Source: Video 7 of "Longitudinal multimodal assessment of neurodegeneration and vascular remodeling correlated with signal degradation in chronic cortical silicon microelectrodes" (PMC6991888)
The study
The authors implant a single-shank, 16-channel silicon electrode in the cortex of adult male Thy1-YFP mice under a glass cranial window, then image vessels and neurons and record brain signals for months. Window-only mice are controls.

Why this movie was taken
It follows the deeper capillaries around the electrode in one implanted mouse (apparently animal G18). Label-free OCT angiography: grey-scale brightness comes from moving blood cells, so vessels without flow look dark, as does tissue shaded from above. Electrode pads and other reflective electrode surfaces can give bright signals that are not flow. Each frame is a maximum projection through deep cortex, focused about 300-400 µm below the window, from one session under isoflurane; sessions are registered to each other. Inset: 2× zoom of the boxed region around the electrode. Label: weeks post-implantation (wpi), 1 to 69; progress bar: days (dpi), 0 to 483. Protocol: roughly weekly for 6 months, then monthly, so frames are unevenly spaced. Scale bar 200 µm (main image).

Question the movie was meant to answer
Does the capillary network around an implanted electrode change over time, and if so where, when and how?

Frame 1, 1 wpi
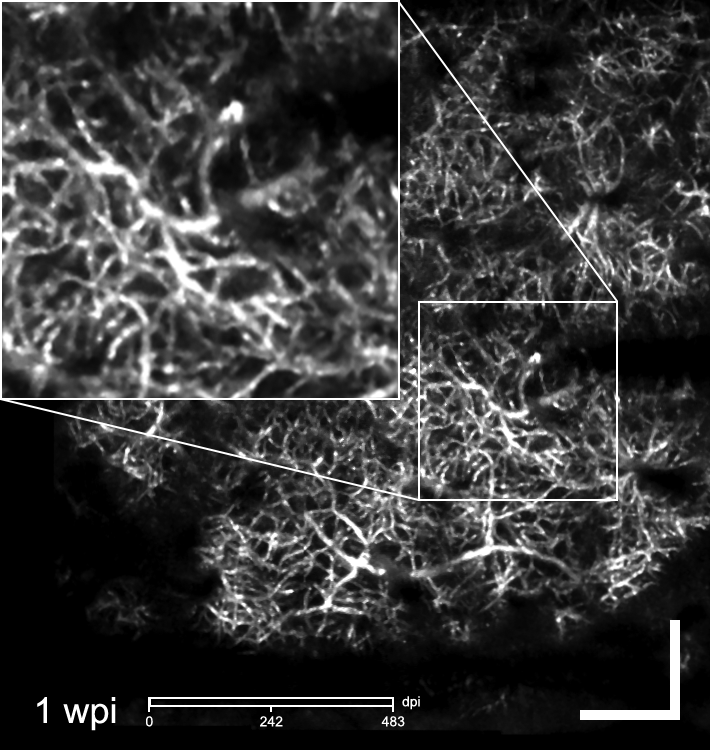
The cortex at this depth is fed by arterioles that plunge from the surface and break into a capillary mesh, which drains into venules climbing back up. Because oxygen diffuses only tens of micrometres, neurons depend on that mesh staying dense and perfused, with endothelial cells, pericytes and astrocyte endfeet maintaining its walls and flow. Moving blood cells make the contrast, so the movie maps perfused vessels rather than all vessels.

One week after insertion, much of the network still carries flow. Capillaries form closed loops between branches, some vessels converge on dark centres, probably where larger vessels run vertically, and a thicker branching vessel runs up to the implant region with flowing capillaries around it. Beside its end, the mesh gives way to a dark patch and a hazy, smooth reflection that is probably electrode surface. That gap could be capillaries severed or compressed by the shank, stalled flow, or tissue shaded by the device or overlying vessels; one frame cannot separate these.

In other implant studies, the first week brings microglial and astrocytic activation, oedema and barrier leakage, none of which is visible here. The experiment now asks whether vessels near the shank are lost, regain flow or remodel, compared with more distant cortex.

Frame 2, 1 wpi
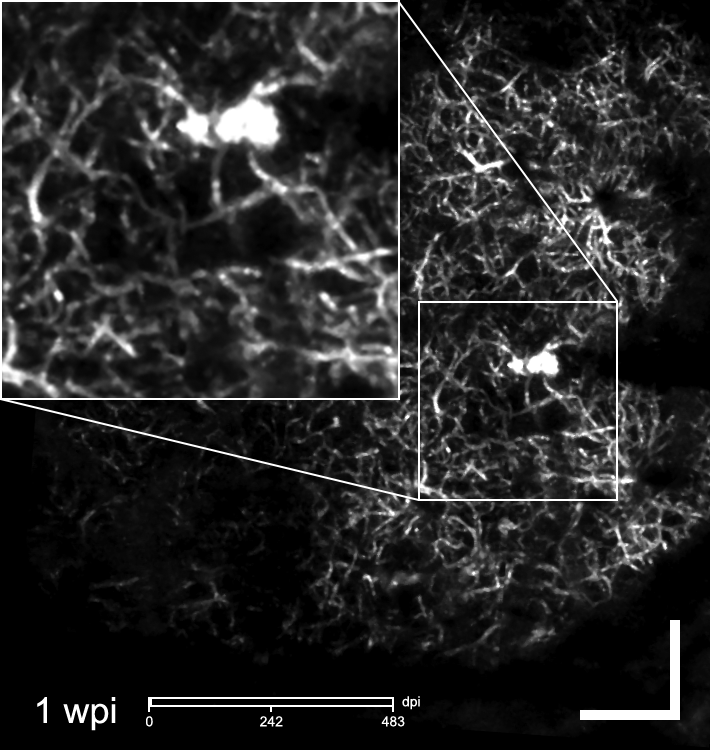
The perfusion map has changed across the whole field within the first week's label, too widely to read as capillary loss at the shank. The thick branching vessel leading to the implant is no longer seen, but neither are thick branches hundreds of micrometres away, and flow signal fades across the cortex farthest from the device on one side while the mesh on the opposite side looks as dense or denser. Whole trunks and their mesh are unlikely to remodel this fast. More probably this session samples a slightly different depth, perhaps because tissue swelling moved or tilted the cortex, with uneven shading; a real drop in flow remains possible.

Around the implant, thin capillaries still carry flow, some right up to saturated patches that are probably electrode pads, with wide dark gaps between them. A flowing vessel now crosses near the earlier haze, so that dark patch cannot be assumed to be lasting vessel loss.

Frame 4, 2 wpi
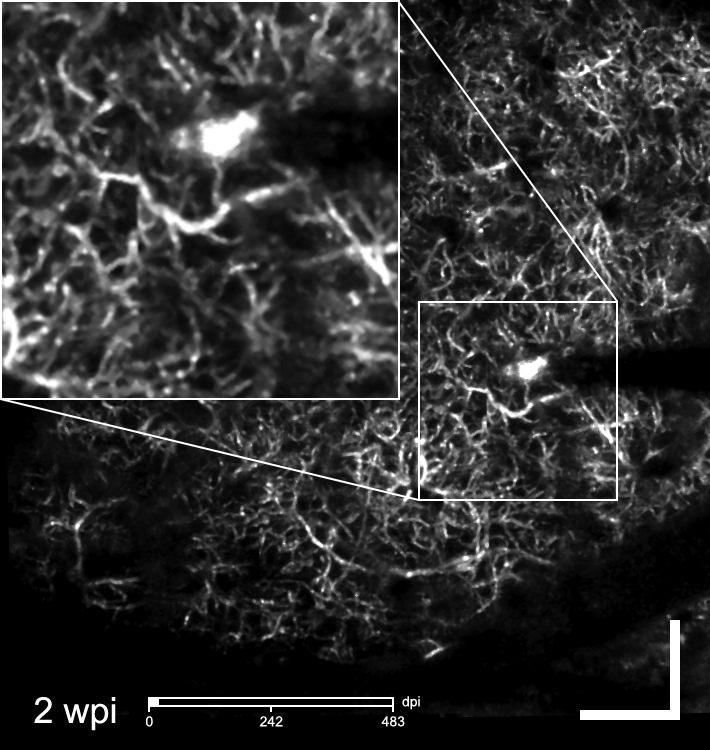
Blood is flowing strongly in a winding vessel just beside the electrode, most likely one that survived insertion rather than a new one. Its course and the small side branch toward the pads match the faint vessel seen at 1 wpi. It could not be traced in an earlier session carrying the same 2 wpi label, so its visibility, brightness and apparent width depend strongly on the depth sampled; faster flow or dilation is possible but unproven. Larger vessels also reappear far from the implant and the pad reflections change, which again points to another depth along the slanted shank.

Capillaries branch below this vessel, in part of the space that looked empty at 1 wpi, and fine segments were already there in the earlier 2 wpi session. Some may be stalled or compressed segments regaining flow as swelling eases. Sprouting is possible at two weeks, but no sprout can be traced here.

A dark gap persists on the side nearer the shank, and a dark band behind the pads is still there, probably largely the shank's shadow. Neither proves capillary loss.

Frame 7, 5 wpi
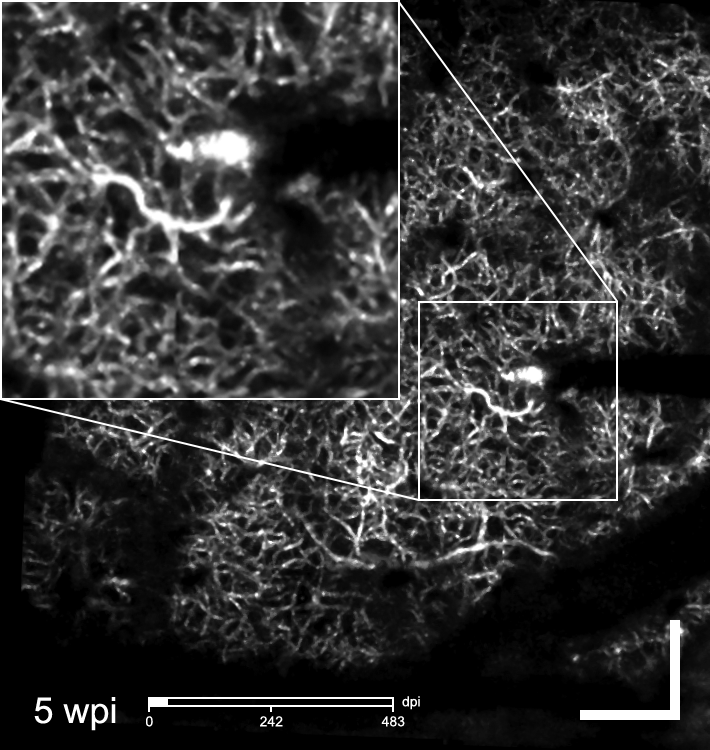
The tissue around the shank is settling inward while the electrode moves sideways. Since 2 wpi, capillary landmarks far to either side have drawn roughly 20 µm toward the shank, as if insertion swelling were easing. The pads and the shank's shadow have shifted roughly 15-25 µm since 1 wpi, toward the winding vessel, which has barely moved. Pads and shadow shift together across the shank's axis, so a change of depth along the shank does not explain it well.

The winding vessel keeps its course and flow at 3, 4 and 5 wpi, which supports a vessel that survived insertion. Below it, sparse segments give way by 4 and 5 wpi to many small closed loops. Stalled capillaries may have regained flow, but mesh also looks denser far from the implant, so depth or window clarity probably explains part of the gain.

Recovery is not uniform. The vessel's continuation past the electrode carried flow until 3 wpi, then was missing at 4 and 5 wpi, where a dark gap borders the shank; stalling, a depth shift or new shading could explain it. The short branches toward the pads are faint now, so their loss is uncertain too.

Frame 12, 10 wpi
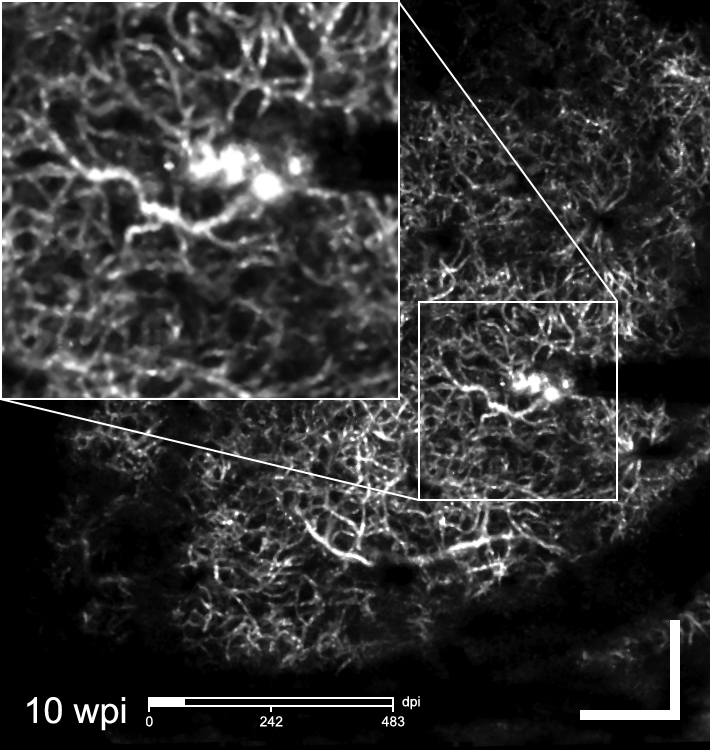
Capillaries now carry flow in most of the strip beside the shank that was dark at 5 wpi. The gap is still there at 6 wpi, then thin perfused segments occupy it from 7 wpi onward, reaching the edge of the shank's shadow by 10 wpi. That argues against permanent capillary loss there. Stalled segments may have reperfused or new links formed, but more pads appear at the same session, so altered depth or shading could also have revealed them.

The electrode keeps migrating: pads and shadow have moved about 15 µm farther across the shank's axis since 5 wpi, while the winding vessel stays almost fixed in the tissue. The gap between them therefore closes. That probably explains why the vessel's end, hooked until 9 wpi, runs straighter into the pads at 10 wpi; the pads may now cover or press the hook. Its brief disappearance at 6 wpi and return at 7 wpi is too reversible for regression and regrowth, so transient stalling or a depth shift fits better.

The mesh below looks fainter at 10 wpi, but so do capillaries upstream along the winding vessel and in cortex far across the shank, so this is not evidence of electrode-specific loss.

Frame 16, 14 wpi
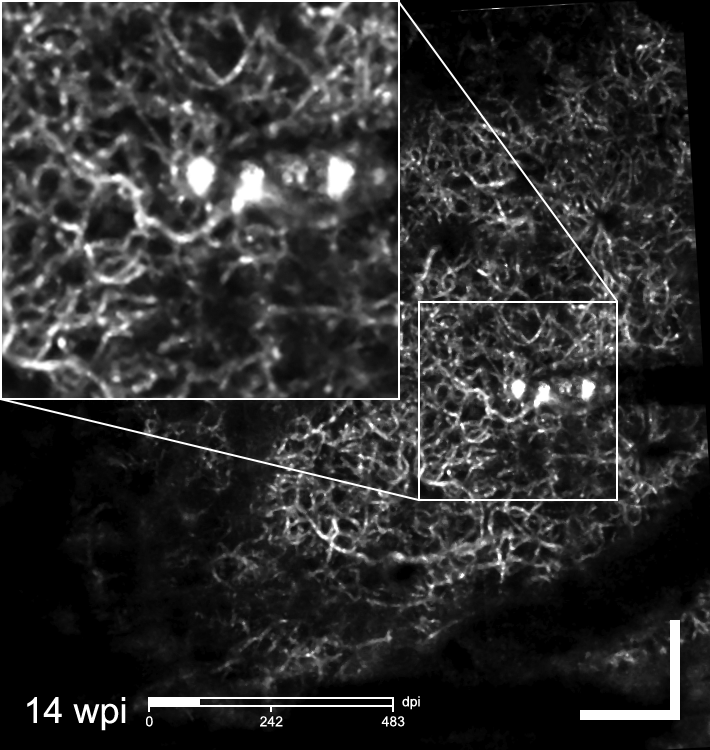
Capillary flow beside the shank is patchy again: on the winding vessel's side, just beyond its end, the mesh perfused at 10 wpi thins at 11 wpi and leaves a dark patch from 12 wpi onward, crossed by only a few flowing segments at 14 wpi. Capillaries there may have stalled, been pruned or been compressed, because the electrode is still advancing toward this side, with pads and shadow about 10 µm farther on since 10 wpi. However, more pads come into view along the shank and cortex far across it loses signal, so changed depth or shading could explain much of the loss.

The winding vessel keeps flowing in almost the same place, and its straighter end toward the pads persists in every session. That weakens the idea of a chance projection and fits a fixed vessel being approached by the device. It looks thinner and fainter at 14 wpi, possibly from slower flow or sampling off its centre.

Across the shank, flowing capillaries lie close to the pads from 12 wpi, so there is no uniform vessel-free zone around the device. Small loops appear near the winding vessel at 13 and 14 wpi; remodelling is possible, but overlapping vessels could look the same.

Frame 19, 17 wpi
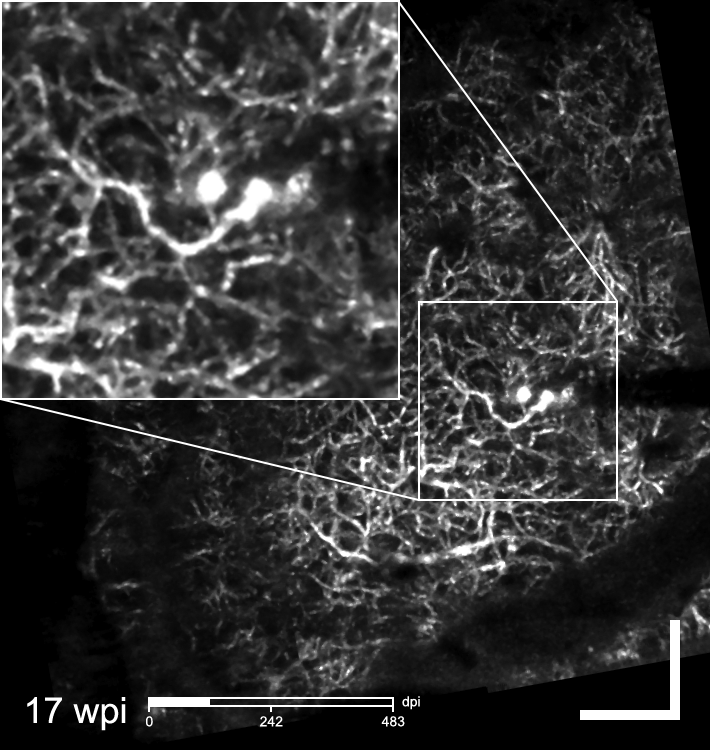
Capillaries again carry flow across much of the patch that had gone dark beside the winding vessel, so pruning now looks a poor explanation for most of that loss. The patch stays sparse at 15 wpi and largely so at 16 wpi. By 17 wpi, branches run from the vessel's lowest bend into the space beyond it. One descending branch is already traceable at 16 wpi. Stalled capillaries may have reperfused or a few links formed, but pads farther along the shank drop out of view and distant larger vessels brighten at the same session. A change in sampled depth or tilt is therefore at least as likely.

The winding vessel looks brighter and wider from 16 wpi, which weakens any reading of its faintness at 14 wpi as lasting decline. Its end stops short of the pad at 15 wpi, then reaches it again, again too reversible for regression and regrowth. Structural remodelling remains unproven, while this vessel's survival beside the implant is the steadier finding.

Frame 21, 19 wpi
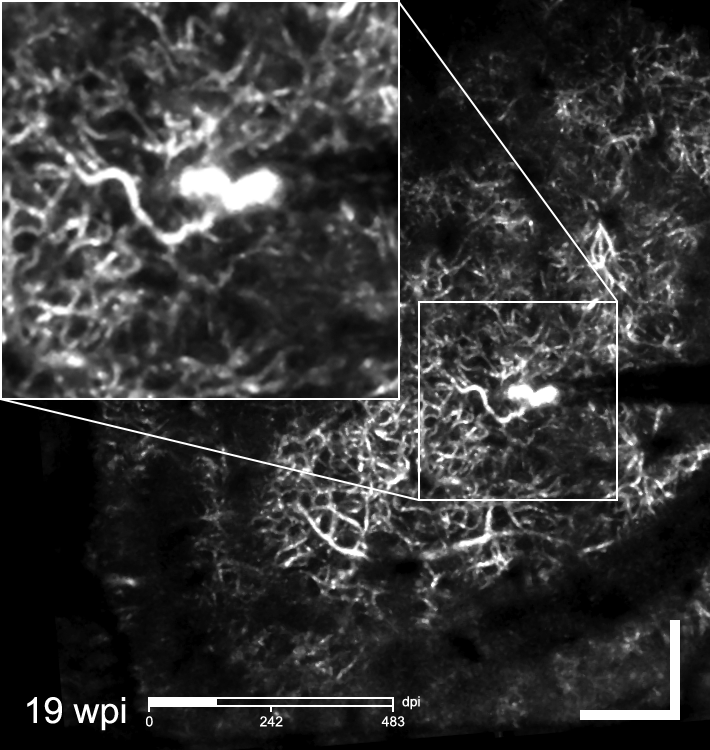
Capillary flow fades again in the patch beyond the winding vessel's lowest bend, so the return at 17 wpi did not last. The loss is stepwise: the mesh thins at 18 wpi, and by 19 wpi mainly faint, hazy segments remain. The branch descending from that bend can still be traced along much the same course, which favours slower flow, attenuated signal or a depth shift over pruning, at least for this branch.

The dimming is uneven. Capillaries on the patch's side away from the pads stay densely perfused, so a purely global drop in flow or signal is unlikely. Local stalling is possible, but the pads brighten and merge while a thick vessel at the edge of the mesh fades by 19 wpi, pointing to changed sampling or shading as well.

The winding vessel still flows, though it looks narrower at 19 wpi. Across the shank, a brighter capillary cluster stands out close to the pads; it could be reperfused, remodelled or simply better sampled.

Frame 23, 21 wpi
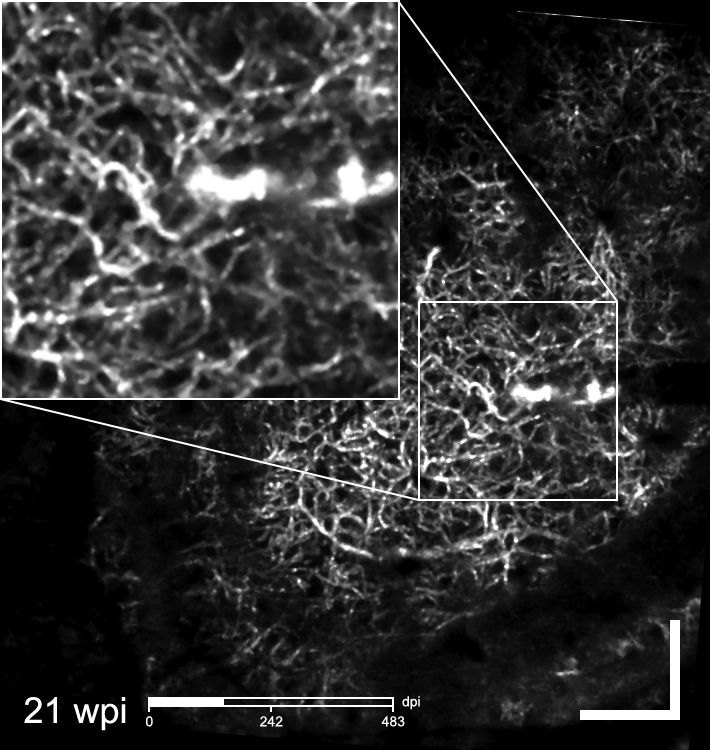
Capillaries again carry flow through the patch beyond the winding vessel's lowest bend, so the fading at 18 and 19 wpi was not lasting loss. Recovery is stepwise: at 20 wpi segments reappear near the bend while dark gaps remain farther out, and by 21 wpi a connected mesh crosses most of the patch. Stalled capillaries may have reperfused, and a few new links are possible. But a second group of pads comes into view at 20 wpi, and by 21 wpi distant thick vessels dim while fine mesh sharpens, so a shift in depth or focus probably explains much of the gain.

The winding vessel still reaches the pads at 20 wpi, but at 21 wpi flow signal stops being strong at its bend and only a faint strand continues. This end has vanished and returned before, so regression cannot be inferred yet. Across the shank, the bright cluster of 19 wpi resolves into ordinary perfused strands, which favours better sampling over lasting remodelling.

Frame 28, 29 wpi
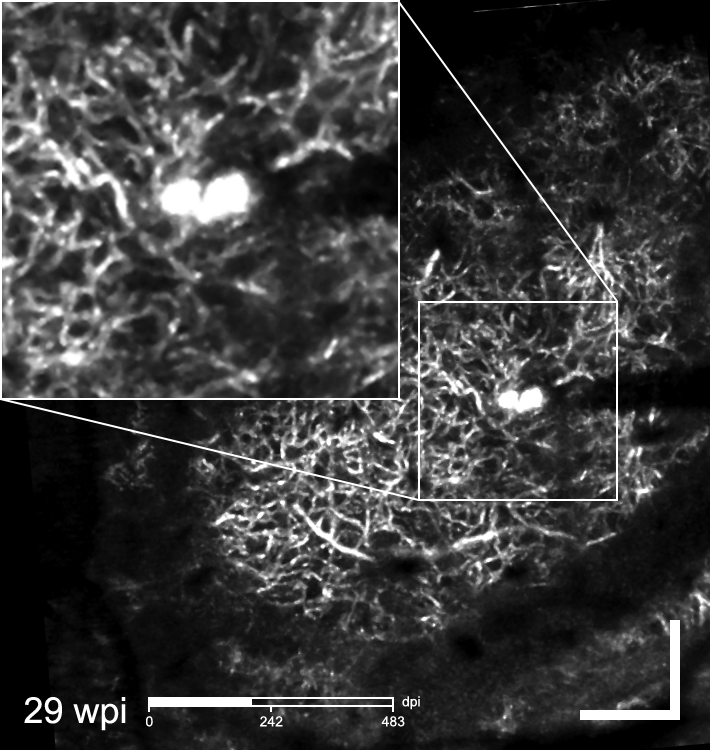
The electrode has moved again: pads and the shank's shadow, nearly stationary or slightly back between 20 and 25 wpi, are about 17 µm farther toward the winding vessel by 29 wpi. That vessel's end toward the pads carries clear flow from 22 to 25 wpi, so its faintness at 21 wpi was not regression. By 29 wpi the end is missing and flow is strong only upstream. The advancing pads may cover, press or displace it; stalling is also possible after a four-week gap.

Across the shank, on the side the device is leaving, a bright vessel segment now borders the shadow. It could be newly sampled, reperfused, or an existing capillary drawn out as the shank moves away, and one session cannot tell these apart.

In the patch beyond the winding vessel's lowest bend, the connected network of 21 wpi thins at 22 and 23 wpi, partly refills at 24 wpi, and is reduced to mostly short, hazy segments at 29 wpi. Mesh farther from the pads on that side stays densely perfused, so a uniform drop in flow is unlikely. Local stalling or compression ahead of the shank is possible, but the second pad group mostly drops from view and the shadow deepens, so altered depth or shading could produce the same pattern.

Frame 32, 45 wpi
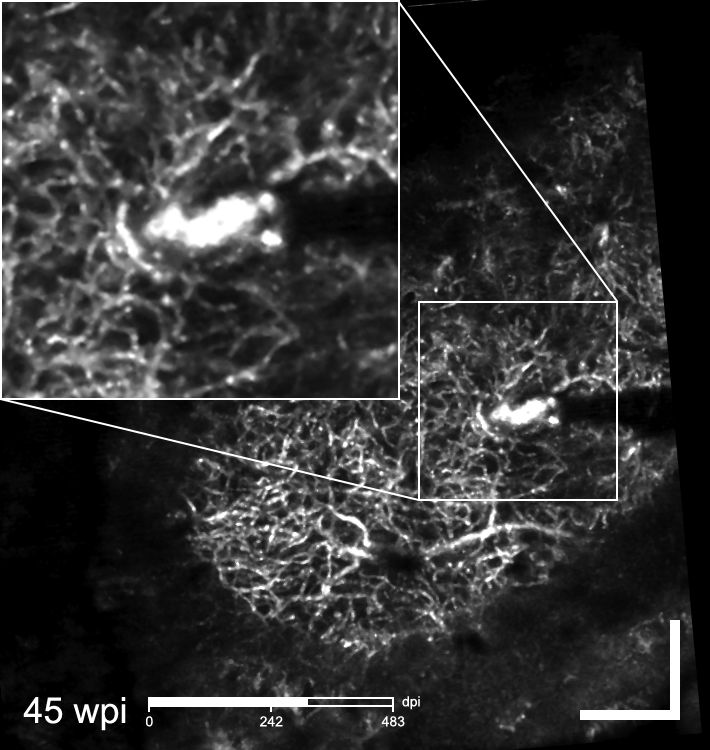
Capillaries across the shank are beginning to align, on the side that the migrating electrode leaves behind. From 33 wpi their dominant direction is oblique, roughly 40-50° to the shank, and similar at every session, whereas until 10 wpi they showed no consistent direction. The bright segment bordering the shadow persists from 29 to 45 wpi, so it is a lasting vessel, and an oblique strand near the pads persists from 33 wpi.

Between 29 and 45 wpi the pads advance about 25 µm across the shank's axis, but landmark capillaries about 125 µm behind them move only about 5 µm. The tissue between is therefore being extended, which could draw existing capillaries out. Ahead of the device, the winding vessel's lower limb is thin at 33 wpi, beaded at 37, then bright by 41 and 45 wpi, curving round the leading pad; it has probably been pushed aside. Its former end into the pads has not clearly returned.

Beyond the old bend, mesh fills in by 37 and 41 wpi, then shows fewer, longer strands at 45 wpi. Depth still varies, and cortex far across the shank dims gradually, probably from shading, so this sparse view is not proof of loss. Monthly gaps would also miss brief stalls.

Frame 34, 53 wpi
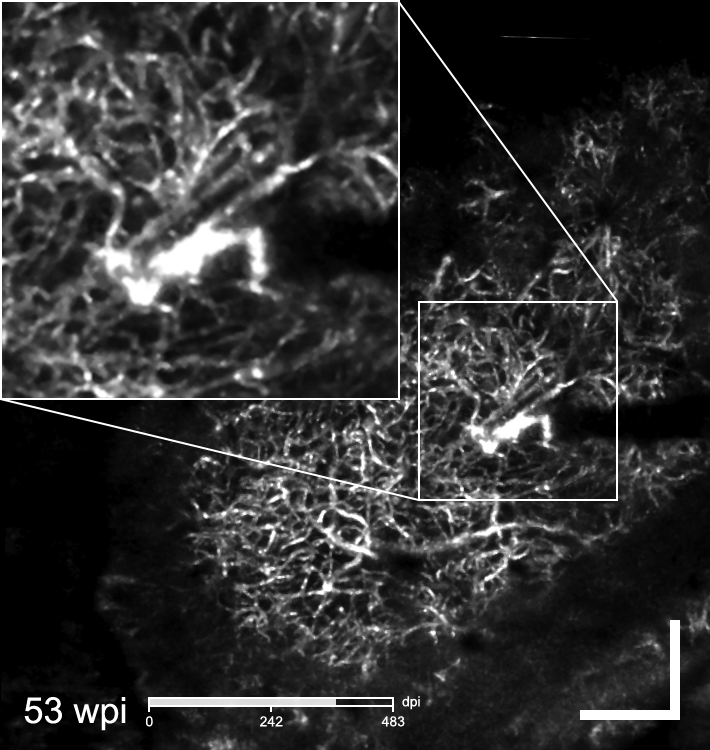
Capillaries across the shank are now drawn out into long, straight vessels that run side by side and fan out from the pads at about 40° to the shank, and all still carry flow a year after implantation. The border vessel stopped near the pads at 45 wpi, shows a thin, beaded continuation at 49 wpi, and by 53 wpi carries strong flow along the pads; the oblique strand seen since 33 wpi gains parallel neighbours.

The timing fits stretching of existing capillaries. The pads advance nearly 30 µm from 45 to 53 wpi, while landmark capillaries behind them hardly follow, so the tissue between, about 125 µm wide at 29 wpi, is now about 170 µm. The border vessel's distant part stays in place while its near end follows the pads. Slow remodelling along the device or reperfusion could add to this, and wider reflections at 53 wpi show that sampling also varies.

The winding vessel still flows, but its lower limb now runs into saturated reflection at the leading pad, so its end cannot be judged. Beyond its old bend, the mesh is sparse at 49 wpi, then refills with fine strands, many roughly aligned with the shank, again arguing against permanent loss.

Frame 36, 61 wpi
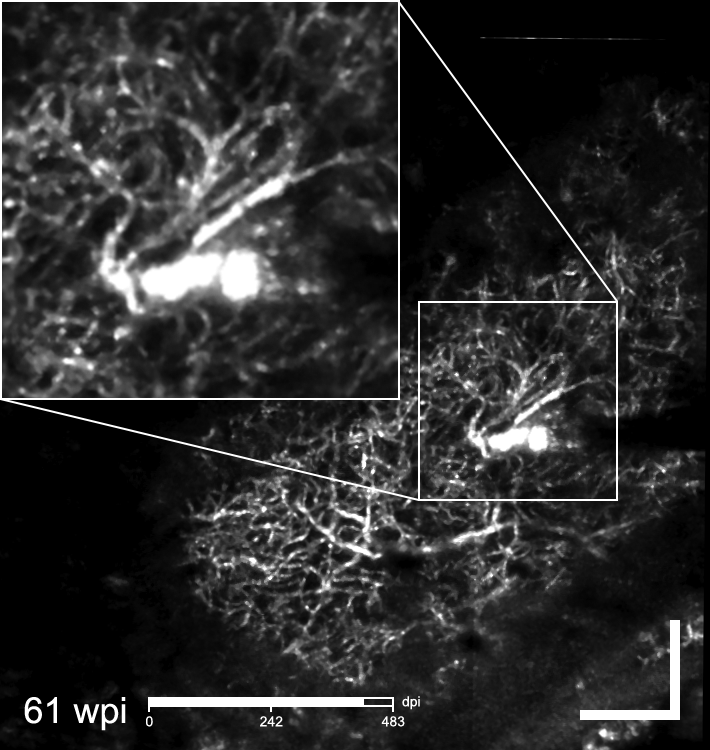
The aligned vessels across the shank keep their flow and become still straighter, which makes a chance appearance at 53 wpi unlikely. By 61 wpi capillaries there share one direction more strongly than nearly all comparable patches of distant cortex. The border vessel keeps its course at 57 and 61 wpi, and one neighbour is joined by a clear Y-shaped branch. The border vessel's stronger signal at 61 wpi could mean faster flow, dilation or better sampling; it runs at about 40° to the shank and stands clear of the pads, so reflection from the shank edge is a poor explanation.

The pads have moved another 25 µm since 53 wpi, and the tissue behind them, about 125 µm wide at 29 wpi, is now about 190 µm. Stretching of existing capillaries therefore remains the best explanation, though new or rerouted vessels cannot be excluded.

The winding vessel's lower limb, hidden in reflection at 53 wpi, again curves round the leading pad at 61 wpi, lower in the tissue than at 45 wpi, so it appears to be carried ahead of the device. Its upstream part is interrupted at 57 wpi and returns. Beyond its old bend, fine mesh darkens next to the pads at 57 wpi and only partly returns; compression or stalling is possible, but lasting loss is unproven.

